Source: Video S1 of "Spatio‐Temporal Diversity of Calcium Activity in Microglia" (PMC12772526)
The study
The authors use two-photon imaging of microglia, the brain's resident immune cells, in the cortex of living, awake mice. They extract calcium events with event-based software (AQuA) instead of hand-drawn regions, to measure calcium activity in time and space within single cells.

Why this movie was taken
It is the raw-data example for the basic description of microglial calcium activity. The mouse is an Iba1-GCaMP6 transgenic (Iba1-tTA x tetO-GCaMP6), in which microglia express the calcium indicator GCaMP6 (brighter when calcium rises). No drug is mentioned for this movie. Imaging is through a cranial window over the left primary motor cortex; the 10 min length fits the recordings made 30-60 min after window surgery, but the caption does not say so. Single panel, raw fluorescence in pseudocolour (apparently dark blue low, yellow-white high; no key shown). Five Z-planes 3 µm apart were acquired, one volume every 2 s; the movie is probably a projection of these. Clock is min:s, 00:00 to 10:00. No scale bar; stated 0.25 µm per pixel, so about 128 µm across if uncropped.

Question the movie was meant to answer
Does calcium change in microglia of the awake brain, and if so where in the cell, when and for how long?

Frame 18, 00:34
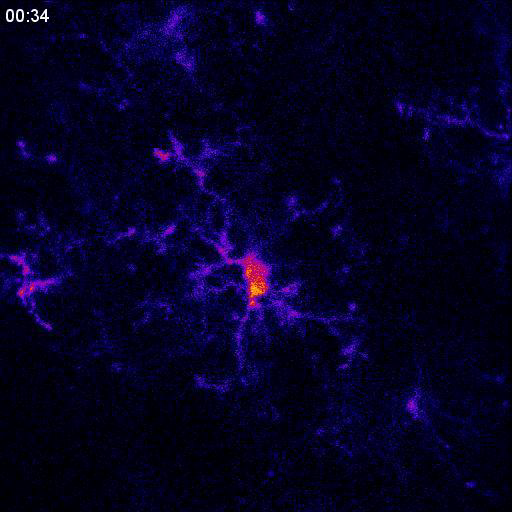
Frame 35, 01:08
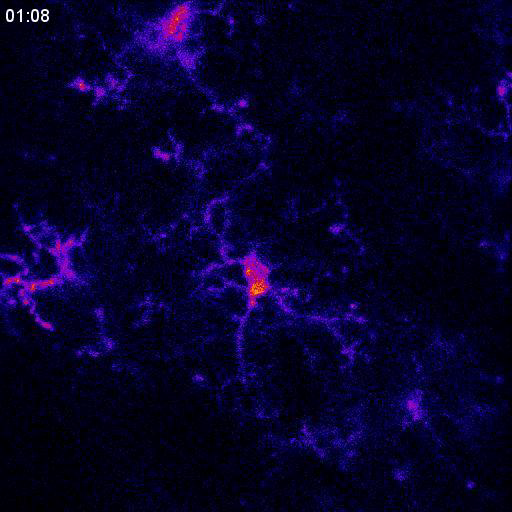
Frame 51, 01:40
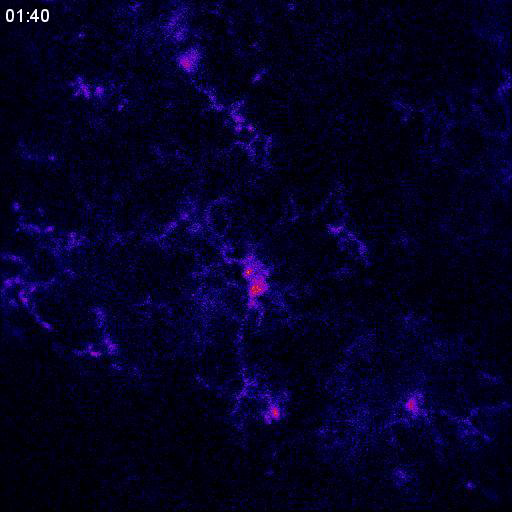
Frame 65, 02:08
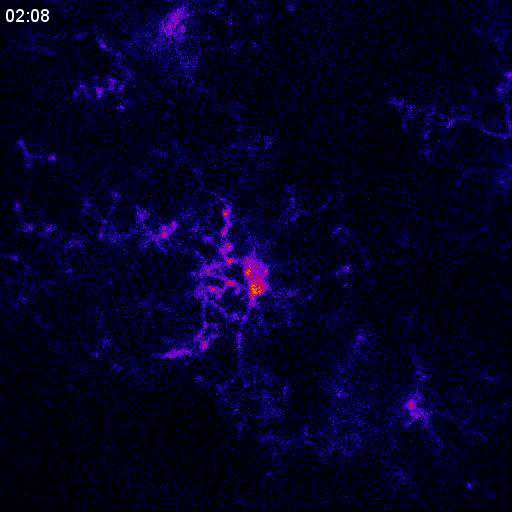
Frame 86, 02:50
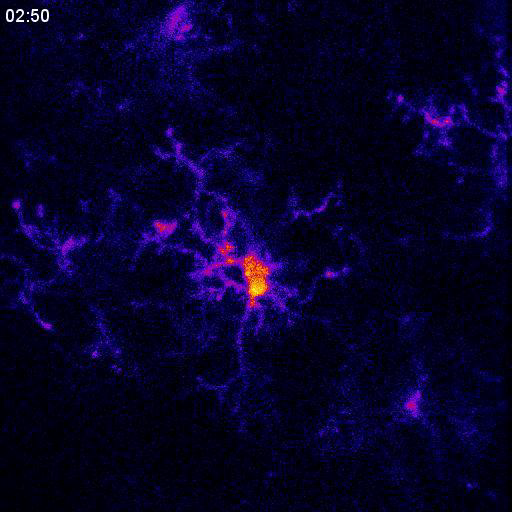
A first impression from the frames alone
One process repeatedly leads the soma but once fails to recruit it. Seen: the upper-left process is active before the somatic rise at 02:28-02:50, 05:30-05:44 and 07:06-07:14. At 00:40-01:02 a strong rise along the same process reaches its base with no matching somatic surge. Inference: this branch could be a preferred initiation site with a gated entry into the soma, set by IP3 receptor readiness, store filling or branch geometry. The failed event followed the soma's falling phase (00:00-00:34), which would fit a refractory soma. Not every somatic rise follows this pattern: the left arbor led near 03:40 and lower-right branches were active before 08:14-08:20. The order alone does not prove causation.

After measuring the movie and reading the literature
Branch calcium does not reliably lead the cell body
In one microglial cell, calcium rises in the upper-left branches preceded 2 of 7 cell-body rises, no more than chance, and some stopped short of the cell body, which the paper already describes as a general behaviour.

First, what cannot be settled: this is one cell with seven somatic onsets sampled every 2 s, nothing was perturbed, and the only other movie is the segmentation of the same recording. Cause is untested.

Microglial processes show frequent calcium rises and the soma fewer. The first reader proposed that one upper-left process repeatedly ignites the soma, fails once at 00:40, and that a refractory soma explains the failure.

The 00:40 event is real: the shaft rose about 140% and the base 70%, while the fading soma gained at most 7-12% over trend. It is not unique; at 04:14 the branch rose 84-126% with 6% in the soma.

The repeated lead is not upheld. Base and shaft rises preceded 2 of 7 somatic onsets, as expected by chance, whereas a planted leader was found in 6 or 7. At 08:14 and 03:34 the soma rose first; at 07:06 the difference was one frame. Of nine shaft rises, three began after the soma, three could have led and three recruited nothing.

Some measurements favour the reader. At 02:42 the tip rose 18-20 s before the soma, and the authors' segmentation joins process and soma in one object, coloured in the process first. At 05:30 the shaft led by about 8 s, though other branches were active too. Occasional true entry is therefore credible, in one of the three cited cases by the authors' segmentation.

Anatomy complicates 'one process': Figure S5, apparently this cell, states that the loop is two processes overlapping in depth. The left limb joins clearly at 02:42-02:50.

The refractory account is unsupported but not excluded. The 00:40 and 07:06 rises came at similar somatic levels and delays after the last peak (at least 36 s and 34 s) with different outcomes, and delay did not predict response in nine rises. Failures did tend to have shorter delays, but in three against three.

The ordinary explanation is compartmentalised process activity, some of it entering the soma (inference, about 80%). The paper reports this: Figure S3J shows the same process with and without soma entry, Figure S4 counts 43 entering and 79 stopping short, and Figure 3 shows stops at branch points. It does not report lags or somatic history, and those tests are null here. Conditional recruitment is published for astrocytes (PMC11089000, PMC11649242). A possible link with how much of the arbor is active (rho=0.74, n=9) does not survive correction and may reflect spread from the soma. Interest is low.

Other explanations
Refractory soma (about 8%): not supported, not excluded. Against: at 07:06 and 00:40 the limb rose at a similar somatic level (120 versus 126) and a similar delay after the last peak (34 s versus at least 36 s), both on a somatic fall, yet only 07:06 was followed by a somatic rise of about 26%. Across 9 limb rises delay does not predict the somatic response (rho=0.23, p=0.55). For: among the 6 rises not preceded by the soma's own onset, failures had delays of 20, 36, 52 s and possible leads 34, 66, 112 s, a trend in the predicted direction but 3 versus 3; somatic level correlates -0.5 (p=0.17).
Preferred initiation branch (about 6%): for, 02:42 and 05:30; against, 2 of 7 at chance and reversed order in 2 events.
Shared extracellular drive to branch and soma (about 20% for individual events, compatible with the best explanation): for, near-simultaneous onsets at 01:56 and 07:06; the paper shows purinergic dependence. Untested here.
Branch-point or patchy-ER gating at 00:40 (about 40%, compatible): for, the paper's 55/55 branch-point stops and ER discussion. Untested here; ER was not imaged.
Artefact as the whole account (about 7%): projection overlap of two processes is real (Figures S2, S5), but limb rises are local and large (z 6-12).

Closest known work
Nearest: PMC12772526 (source, opened). Same: process events that do or do not enter the soma, including from one process. Left as new: lag and history analysis of this one cell, which came out null.
PMC7402678 (opened, passages): awake-mouse microglia; 48% of surveyed acute-window cells had process without somatic activity; soma-process synchrony after status epilepticus. No single-branch order in the passages read.
PMC11089000 (opened, passages): hippocampal astrocytes; process-to-soma propagation sometimes fails, depending on arousal and prior activity. Same mechanism idea, other cell type.
PMC11649242 (opened, passages): cortical astrocytes; soma recruited when about 23% of the arbor is active. Same kind of rule, other cell type.
PMC10791787 (abstract opening only): slice microglia; transients about 5 times more frequent in processes than somata.

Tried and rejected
Cross-correlation and lead counts with circular shifts, with a planted-leader control. The peak-r version was dropped as too lenient: an unrelated neighbouring cell also gave p=0.000. Upper-right process: 4 of 5 larger somatic onsets (p=0.004, uncorrected, 8 regions), but 4 of 7 of all onsets (p=0.12); post hoc, not claimed. Delay since last somatic peak, somatic level and limb amplitude as predictors of recruitment: none significant in 9 rises. My first draft said 07:06 came sooner after a somatic peak than 00:40; with one detector for both, the delays are 34 s and at least 36 s, so I now call them similar. Drift and repeated frames do not explain the events.

